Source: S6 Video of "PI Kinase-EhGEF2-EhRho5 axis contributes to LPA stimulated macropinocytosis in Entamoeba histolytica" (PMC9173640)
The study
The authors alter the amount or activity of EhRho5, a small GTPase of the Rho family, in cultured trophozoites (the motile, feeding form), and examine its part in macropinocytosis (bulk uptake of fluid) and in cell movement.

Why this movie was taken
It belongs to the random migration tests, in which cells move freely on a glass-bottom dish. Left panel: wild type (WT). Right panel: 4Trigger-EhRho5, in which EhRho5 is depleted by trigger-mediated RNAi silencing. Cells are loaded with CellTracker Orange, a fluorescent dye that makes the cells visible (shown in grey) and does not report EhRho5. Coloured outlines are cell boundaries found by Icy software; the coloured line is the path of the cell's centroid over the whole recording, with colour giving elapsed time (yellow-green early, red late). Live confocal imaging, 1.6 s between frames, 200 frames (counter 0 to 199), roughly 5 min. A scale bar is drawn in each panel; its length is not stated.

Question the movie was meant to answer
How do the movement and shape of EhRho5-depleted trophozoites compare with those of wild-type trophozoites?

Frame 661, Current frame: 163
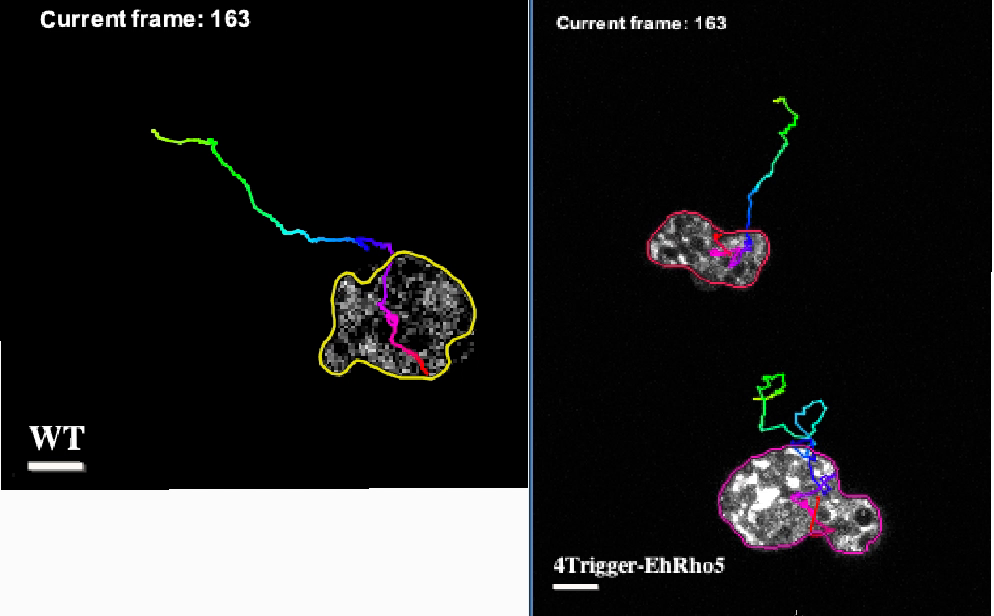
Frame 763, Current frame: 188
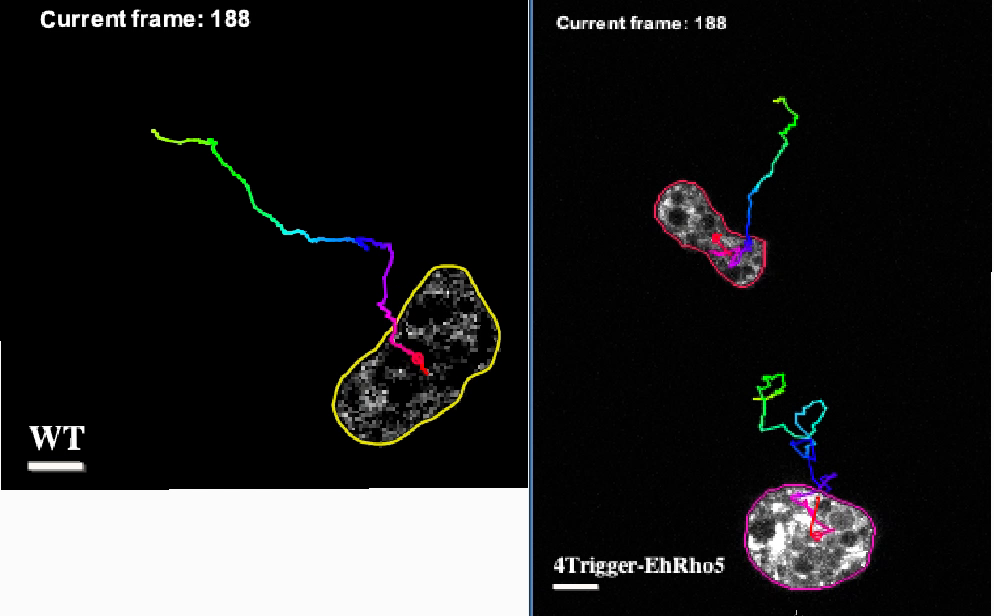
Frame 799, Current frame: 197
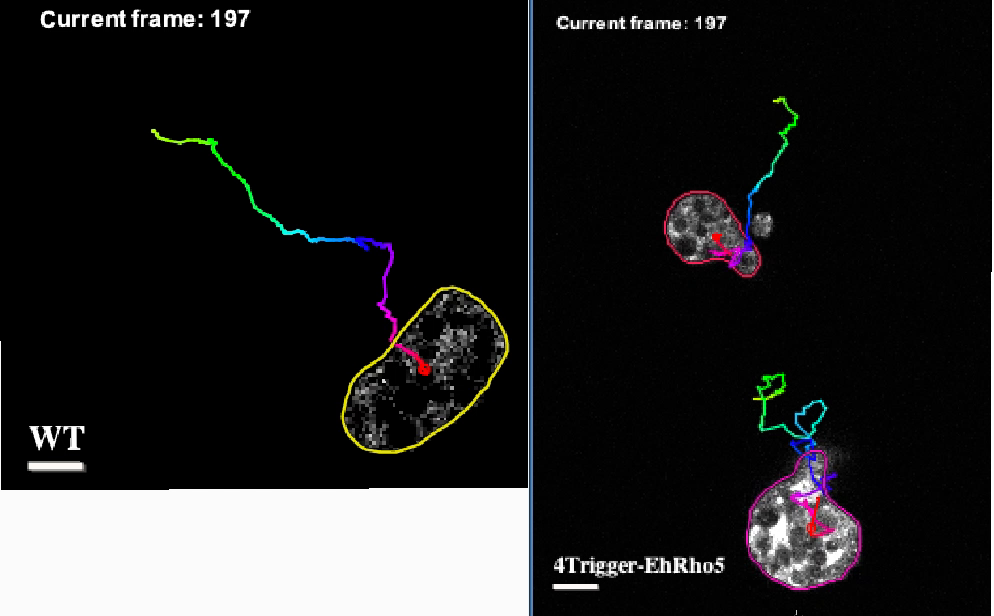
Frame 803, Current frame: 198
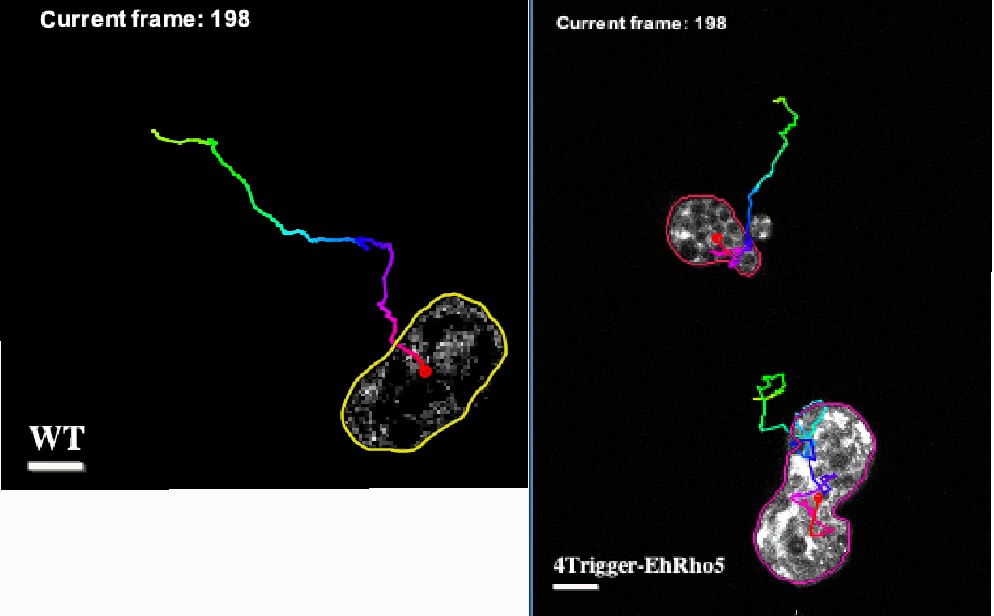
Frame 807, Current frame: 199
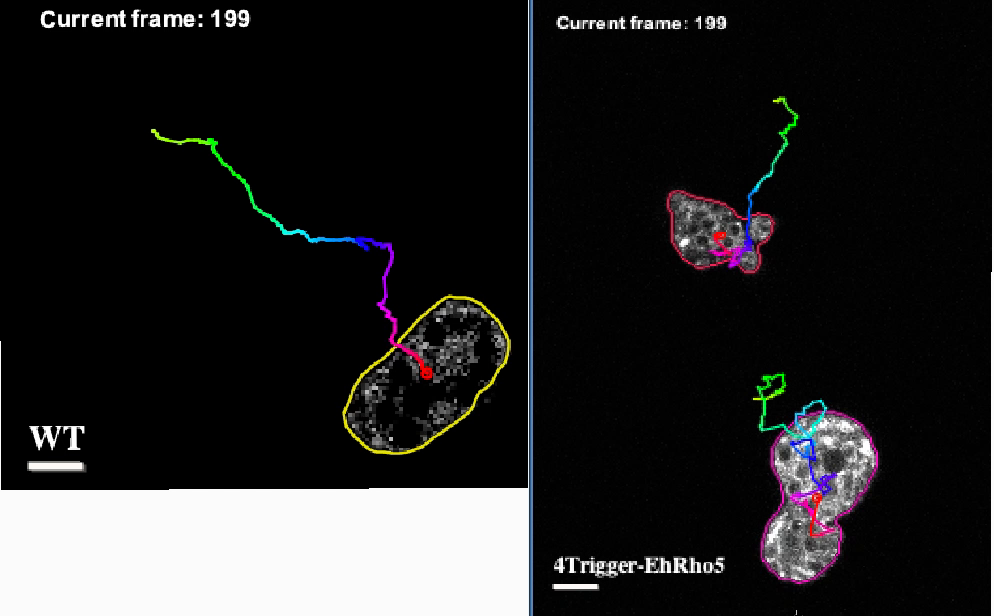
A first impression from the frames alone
Two separate silenced cells change abruptly in nearly the same frames, three times late in the movie. Seen: at clock 161-163 the upper cell's arm swells and, one step later, the lower cell throws out a necked lobe. Around 170-175 the upper cell's arm becomes out-of-focus haze while the lower cell's rear lobe vanishes. At 194-197 haze or a disc appears beside the upper cell while haze and then a lobe form behind the lower cell. The cells do not touch. Inference: shared movement of the optical plane could bring parts of both cells in and out together and would inflate apparent front switching. A shared mechanical, fluid-flow or chemical stimulus could instead trigger both cortices. Chance is quite possible because both cells deform often. The near-absence of change in the upper cell at 197-198, while the lower cell surges, argues against focus being the only cause. This bears directly on whether the low persistence is real.

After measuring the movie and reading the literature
Two amoebae's late shape jumps: probably chance
In one film of two separate EhRho5-depleted amoebae, all three of the lower cell's big late shape jumps fall close to a jump of the upper cell, but the cells change shape so often that this timing is not clearly better than chance, and a shared cause was neither shown nor fully excluded.

What cannot be settled comes first. There is no z-stack, focus log or flow control, and there is one pair of cells, so the cause of the near-coincidences is untested.

Entamoeba trophozoites on glass move by pressure-filled lobes (PMC11302856), which in one confocal plane appear and vanish abruptly. Two silenced cells do this three times late in the film. All three pairs of changes are visible, but none begins in the same step. The upper cell reorganises at frame 657 while the lower is still; the lower erupts one step later. In the second pair the sharp lower loss at 707 follows the upper arm's disappearance by about three steps, within a contraction running since 669. In the third, haze by the lower cell had been building since about 763.

Over the whole record, the amount of shape change in one cell says nothing about the other (r=0.004), and 6 of 16 large upper-cell events have a lower-cell partner within two steps, where 4.8 are expected. In the late window 3 of 6 upper events are matched (p=0.26). Seen from the lower cell it is 3 of 3 (p=0.08), suggestive but short of proof. The test would miss a few isolated shared events more often than not.

One result goes against independence. The signed change in imaged area co-varies weakly over the record (r about 0.18) and clearly late (r=0.45), while the separately recorded wild-type cell shows no such relation. The late window was picked because it looked coincident; allowing for that, p is 0.017-0.10, and over nine measures together 0.11. S5, with imperfect sampling, leans the same way in a GFP-EhRho5 pair, so silencing is not implicated.

Could the focal plane have moved? At 657 the lower cell's interior pattern is kept while the upper's is lost, and at 707 the reverse, so 2 of 3 pairs argue against a whole-field shift. The third does not: both patterns change at 803. Small sharpness correlations over the record allow minor optical jitter. That individual protrusions lift out of the plane is my inference.

The paper reports speed and roundness (Fig 3J, S3D), not pair timing or persistence, so the reader's concern about low persistence does not touch a published claim. I judge chance most likely, some optical or timing jitter next, and a shared biological cue least likely. There is nothing here to report as a finding.

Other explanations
1. Shared optical cause: focal-plane movement, or illumination or frame-timing jitter, contributing to the co-variation (about 20%; focus as the whole cause of all three pairs, under 5%). For: late signed-area correlation; sharpness change correlates over the record (r=0.18, p=0.01) and in 44 quiet steps (r=0.32, p=0.03), total-intensity change also (|change| r=0.18, two-sided p=0.02; late signed r=0.46); detrended texture r=0.12, p=0.055. Against: late sharpness correlation is 0.00; in 2 of 3 pairs one cell keeps its interior pattern while the other loses it (657: lower 0.84, upper -0.03; 707: upper 0.85, lower 0.22). The third pair is not cleared: at 803 the upper body texture also drops (whole body 0.60, 12th percentile; 13 patches 0.49-0.86 against 0.63-0.90 one step earlier), although its vacuoles remain sharp by eye. The focus test has no known focus shift to calibrate it.
2. Shared flow, mechanical or chemical stimulus (about 8%). For: the same signed-area co-variation; the upper cell changes first in 3 of 3 pairs. Against: no lag peak, no common lateral displacement (y r=-0.07, x r=-0.01), no flow or addition in Methods. Not tested by experiment.
3. Dropped images (about 2%): the one missing right-panel image is near clock 97, far from these events.
4. Cell-to-cell signalling (about 2%): no evidence for it and no test.

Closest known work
Nearest: PMC11302856 (opened by keyword passages). E. histolytica on glass moves by pressure-filled blebs and pseudopods after exploratory pseudorandom blebbing. Same: abrupt lobes in single cells. Different: no timing between neighbouring cells in the passages read. PMC10217974 (opened by keyword passages): repeats pseudorandom blebbing before pseudopod growth; no neighbour timing in those passages. PMC11560011 (opened by keyword passages): EhRacM silencing lowers track linearity on glass; different GTPase, no coincidence test seen. PMC6391022 (not opened; abstract): bleb inflation in zebrafish germ cells draws on cytoplasm within the cell. Searches on shared stimulus, neighbour signalling, flow and focus drift showed no title or opening on synchronous neighbouring Entamoeba. What is left as new: only an unproven co-variation in one pair, not enough to claim.

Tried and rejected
Event coincidence at four thresholds and three tolerances over the record: none above chance, lowest p 0.22; repeated for the late window: lowest p 0.07. Lags -8 to +8: no positive peak. Ring haze: slow level r=0.37 (p=0.045), frame-to-frame change not correlated. Lateral stage shift: none. First WT outline fill failed in many frames and was redone with 194 of 198 steps usable. First S5 correlations near 0.7 came from duplicate and irregular frames and were dropped. Could not be run: z-stack, focus log, calibrated focus shift, flow control, more cells per field.

